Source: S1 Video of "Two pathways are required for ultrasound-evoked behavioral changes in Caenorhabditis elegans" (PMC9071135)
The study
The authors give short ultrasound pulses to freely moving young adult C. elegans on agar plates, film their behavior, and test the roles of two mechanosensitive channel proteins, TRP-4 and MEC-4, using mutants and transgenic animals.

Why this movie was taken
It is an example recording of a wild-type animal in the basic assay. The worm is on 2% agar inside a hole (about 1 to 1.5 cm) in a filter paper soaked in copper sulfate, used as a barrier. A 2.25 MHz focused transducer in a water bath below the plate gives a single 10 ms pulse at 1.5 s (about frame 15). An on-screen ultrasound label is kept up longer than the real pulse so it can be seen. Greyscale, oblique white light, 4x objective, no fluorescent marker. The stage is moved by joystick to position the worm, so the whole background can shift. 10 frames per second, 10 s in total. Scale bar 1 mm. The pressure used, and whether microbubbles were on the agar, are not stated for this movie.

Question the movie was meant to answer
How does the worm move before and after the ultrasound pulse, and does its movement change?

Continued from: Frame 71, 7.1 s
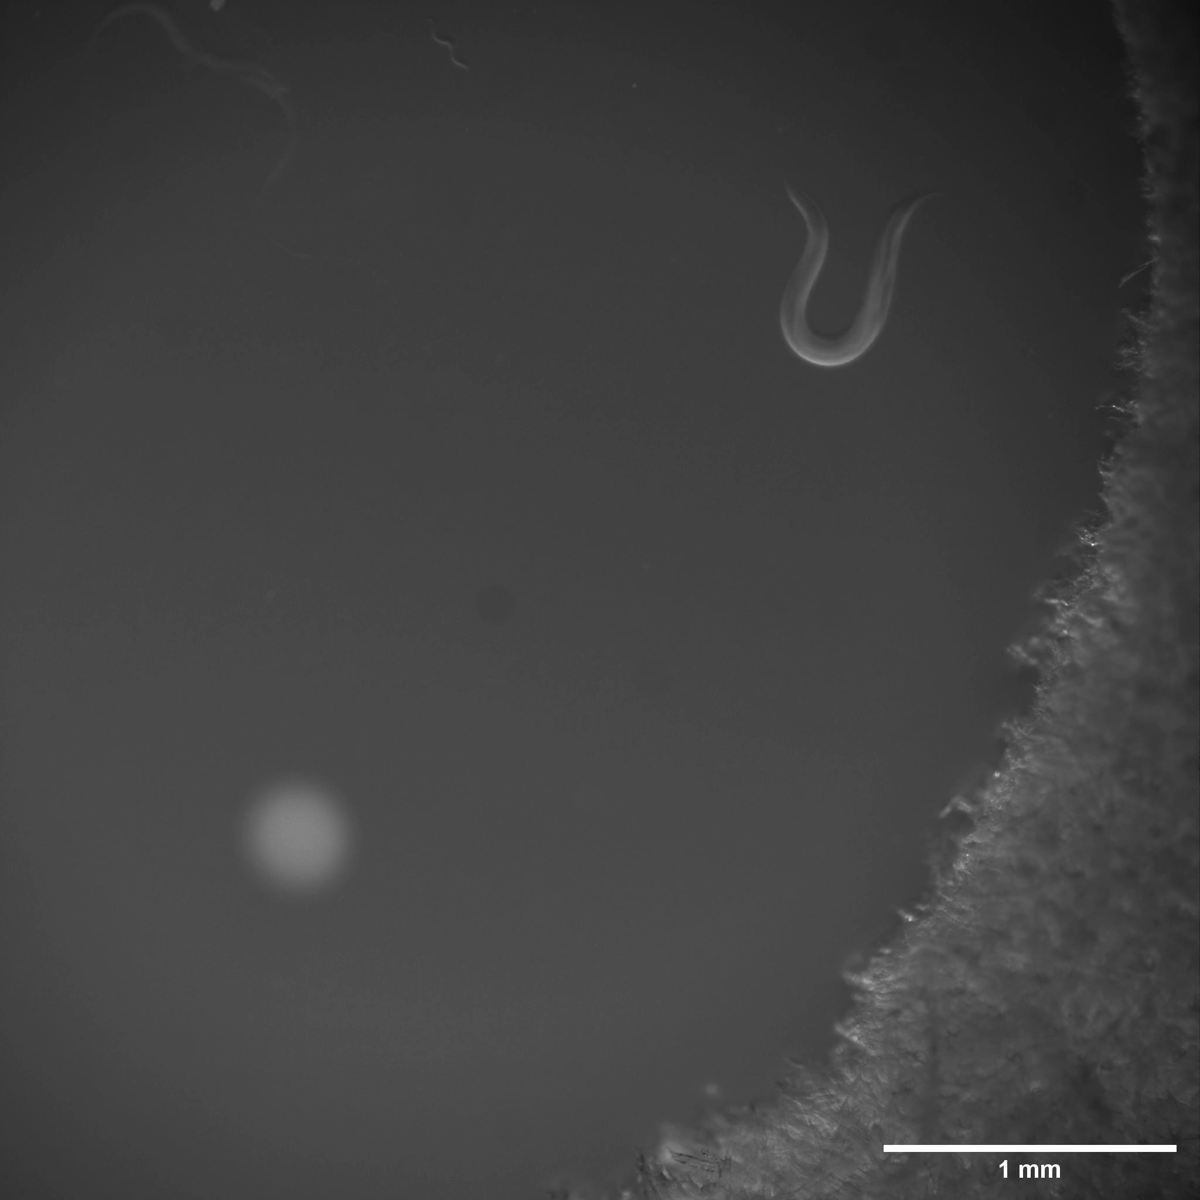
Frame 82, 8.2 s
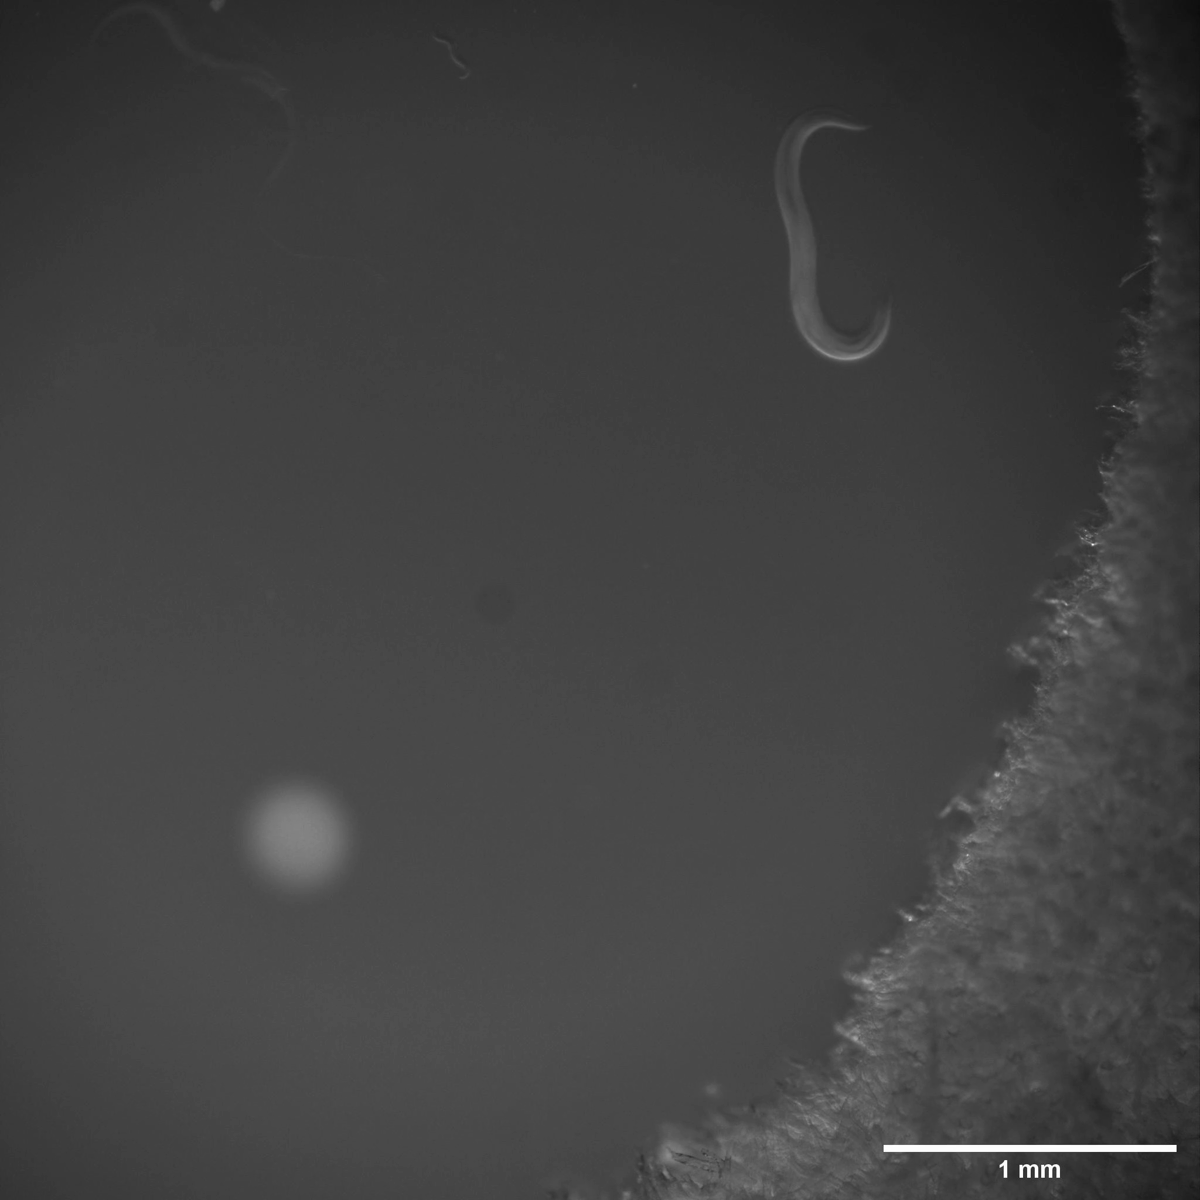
The worm keeps crawling forward, so the switch out of reversal has held for nearly 2 s. Its body slides about 0.35 mm along its path with the paper still. That averages roughly 0.3 mm/s, easing from the brisk exit from the turn to the pace seen just before the pulse. The deep turning bend barely moves on the agar as the body threads through it, so a mid-body bend at 7.1 s now lies in the rear third. This continued head-to-tail travel is what sustained AVB and B-type motor drive would produce.

The head carries its shallow opposite bend until about 7.5 s, then reverses and by 8.2 s hooks strongly toward the paper. Half-waves therefore start about 0.9–1 s apart, similar to the spacing before the pulse. The new hook is on the same side as the deep turn and much stronger than the bend between them, so head and neck drive may still favour the turning side, though an ordinary large head swing could look alike. The head is still about 0.9 mm from the paper, so contact cannot explain it.

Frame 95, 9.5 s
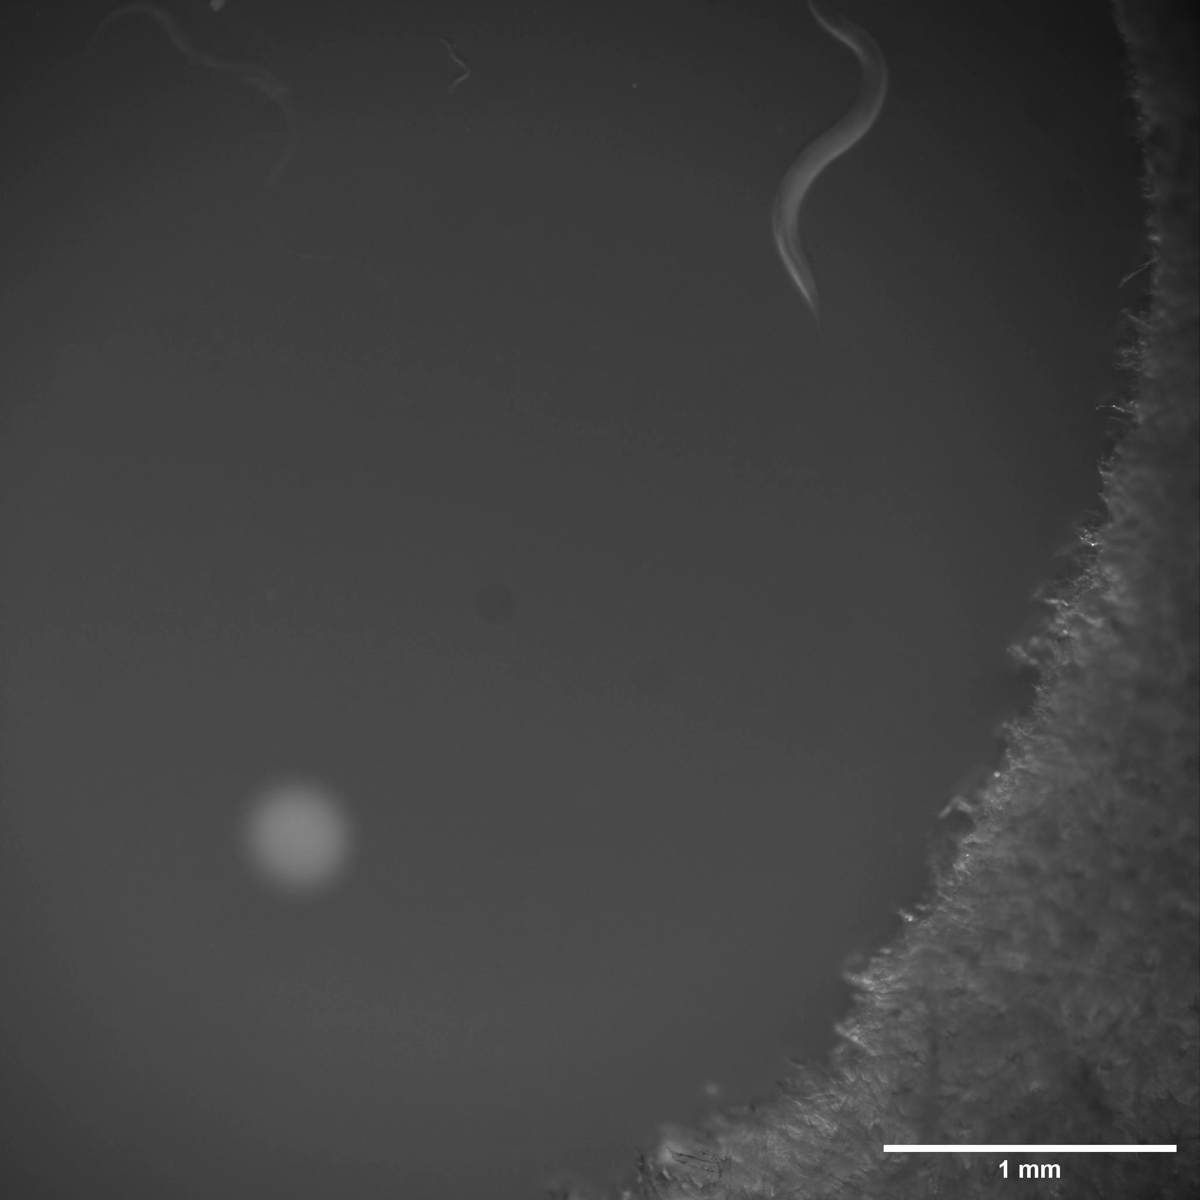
The worm keeps crawling forward, so the new motor program has now held for about 3 s after the turn. Its body slides about 0.45 mm around the old deep bend in 1.3 s, roughly 0.35 mm/s with the paper still, within the pre-pulse range. That bend runs off the tail by about 9.1–9.3 s, so the posture left by the turn is gone and a shallower S-shaped crawl replaces it, as continued AVB and B-type drive would produce.

The head tip begins to flick outward from its hook by 8.3 s, and the head bends away from the paper by 8.7–8.9 s. This return swing weakens my 8.2 s suggestion of lingering turning-side bias; that hook was probably an ordinary large head swing. As it opens, it becomes a rearward-moving trunk bend and drifts about 0.15–0.2 mm on the agar, so threading is less exact here.

The full sequence (halt, long reversal, second standstill, turn, resumed crawling) fits an evoked escape response, but one trial cannot exclude a spontaneous reversal or identify the channel involved.

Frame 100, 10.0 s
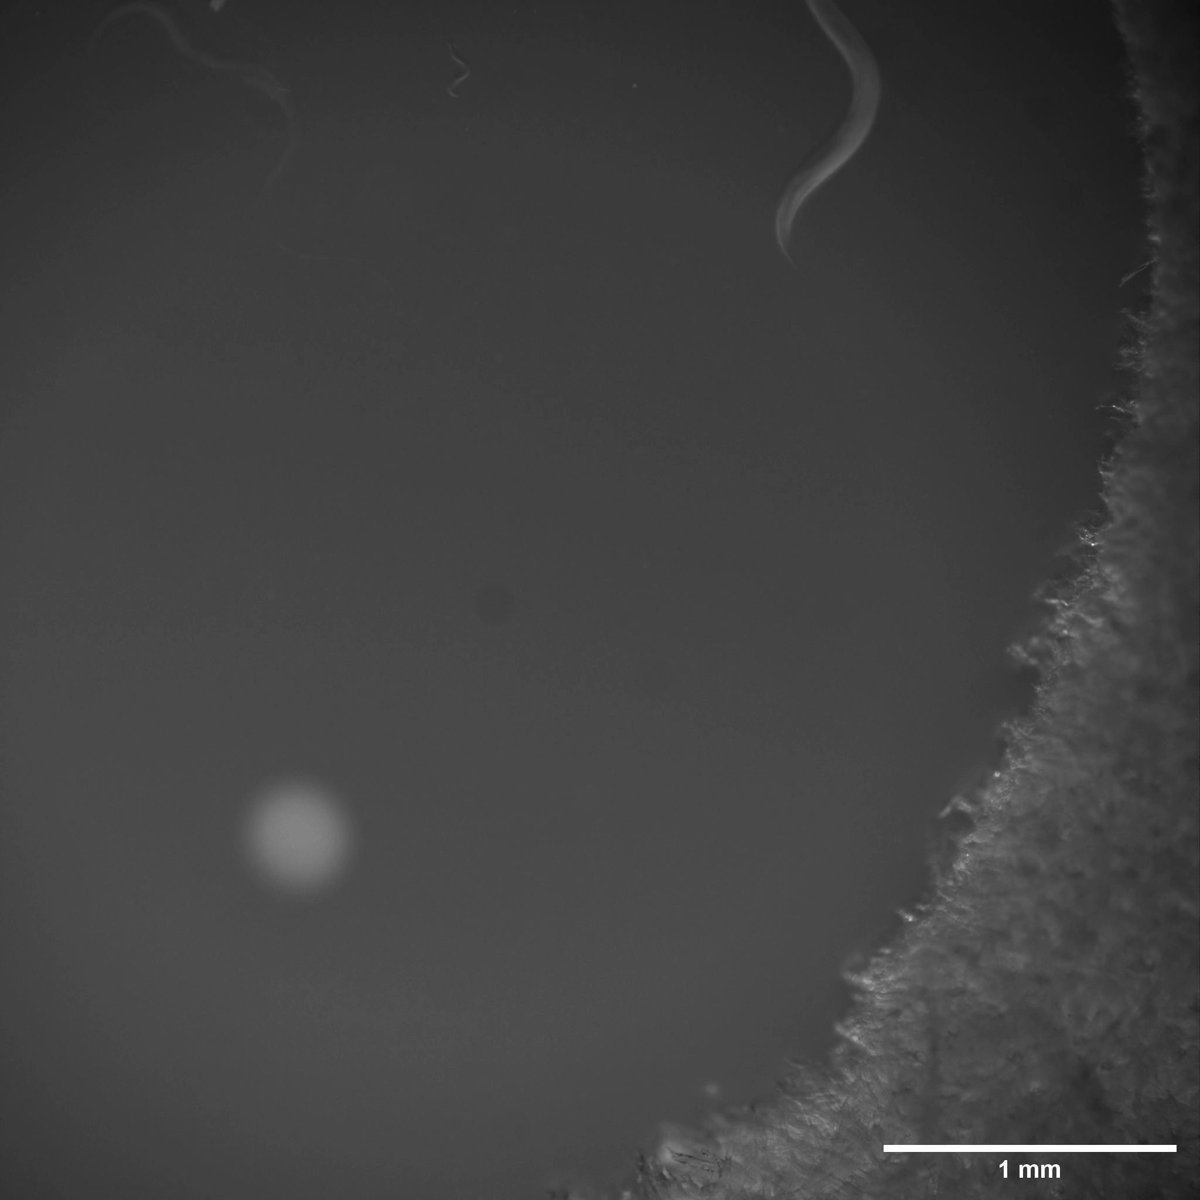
The worm is still crawling forward as the recording ends, about 3.5 s after it left the turn, so the return to forward locomotion is stable. Its tail draws in steadily by about 0.2 mm with the paper still, roughly 0.4-0.45 mm/s, close to the pre-pulse pace. The rear bend stays almost fixed on the agar while the body slides out through it, leaving only the slender tail in its curve. The bend ahead drifts rearward by only about 0.05 mm, so threading is tighter again than during the previous interval. AVB and B-type motor drive probably continues.

The head has left the field, with thicker body now crossing the edge where the narrow front end was, so its swings can no longer be judged.

The animal therefore recovered its forward speed after a reversal bout of nearly 4 s, a standstill of about 1 s and a turn. The pulse seems to have changed behaviour temporarily without lasting motor impairment, although the halt came too close to the pulse to be ordered against it, so its causal role remains uncertain.

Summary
*C. elegans* crawls by sending dorsoventral muscle bends along its body. In other work, AVB and B-type motor neurons drive head-to-tail waves for forward crawling, AVA and A-type neurons drive tail-to-head waves for reversal, and mechanosensory neurons bias the choice.

From 0.0 to about 1.3 s this adult threads forward through nearly fixed bends, easing from about 0.4 to 0.3 mm/s. It halts between 1.3 and 1.5 s, around the pulse, and from 1.5–1.6 s it moves backward, with waves running headward. The reversal peaks near 0.6 mm/s at once, settles to about 0.4 mm/s, and covers about 0.95 mm by 3.8 s. It stops briefly at about 3.9–4.2 s, resumes at 0.4 mm/s, and ends near 5.3 s after about 1.4 mm, one body length. The worm then stays almost still for nearly a second while the head makes a deep bend. From about 6.3 s it pushes out of it, forward again, and the bend travels off the tail by about 9.3 s. It leaves the field crawling at its original speed. The shift from B-type to A-type drive and back is inferred from wave direction; no neural activity is visible.

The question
This movie clearly shows that movement changes around the pulse, but only partly answers whether ultrasound caused it. Frames from 0.0 to 1.3 s show forward crawling; 1.4–1.9 s show the halt and switch to reversal; frames to about 5.3 s show it sustained; 5.3–7.1 s show the standstill and turn; and 7.1–10.0 s show stable forward crawling in a new direction. The reversal far outlasts 10 ms and begins within about 0.2 s of the pulse, so it is active behaviour suiting a sensory response. In earlier work with a similar assay, ultrasound plus microbubbles evoked reversals and omega turns in wild-type worms, whereas low-pressure ultrasound without microbubbles did not [PMC4571289]; neither pressure nor microbubbles is stated here. However, the halt and the pulse fall within about a frame of each other and cannot be ordered, joystick movement shook the plate until shortly before it (though the worm crawled on through that), and worms reverse spontaneously. One wild-type trial cannot separate TRP-4 from MEC-4.

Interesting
1. The reversal does not fade smoothly: it opens with a burst, holds a plateau, halts for about 0.3 s while the head swings, and returns to full plateau speed before it ends. Tail half-waves lengthen, but much of that is the halts, since crawling between them is not slower. First-tap reversals also peak early [PMC12831135]; the mid-reversal halt may be a brief dip in AVA/RIM drive that releases the head. The speeds are fairly certain, the cause a guess. Calcium imaging of AVA and RIM, or tyramine-deficient *tdc-1* mutants, would test it.

2. The worm stands nearly still for almost a second before an open, U-shaped turn, in which the head does not touch the body. The head bend deepens while the trunk is not travelling, so turning drive, perhaps from SMD and RIV, may begin before forward drive returns. In other work, weak tyramine signalling or loss of DD neurons leaves omega turns open [PMC3614513], but an open turn in one wild-type animal may be ordinary variation. Turn angles could be compared across pressures, sham trials and RIV ablation.

3. The probable larva, about 2 mm away, crawls on at about 0.05 mm/s through the pulse with no pause or reversal, and only later curves gradually onto a new course. It may lie outside the focus, or be less sensitive. Confidence is low with one small animal. Mapping the pressure field and testing larvae at the focus would distinguish these.

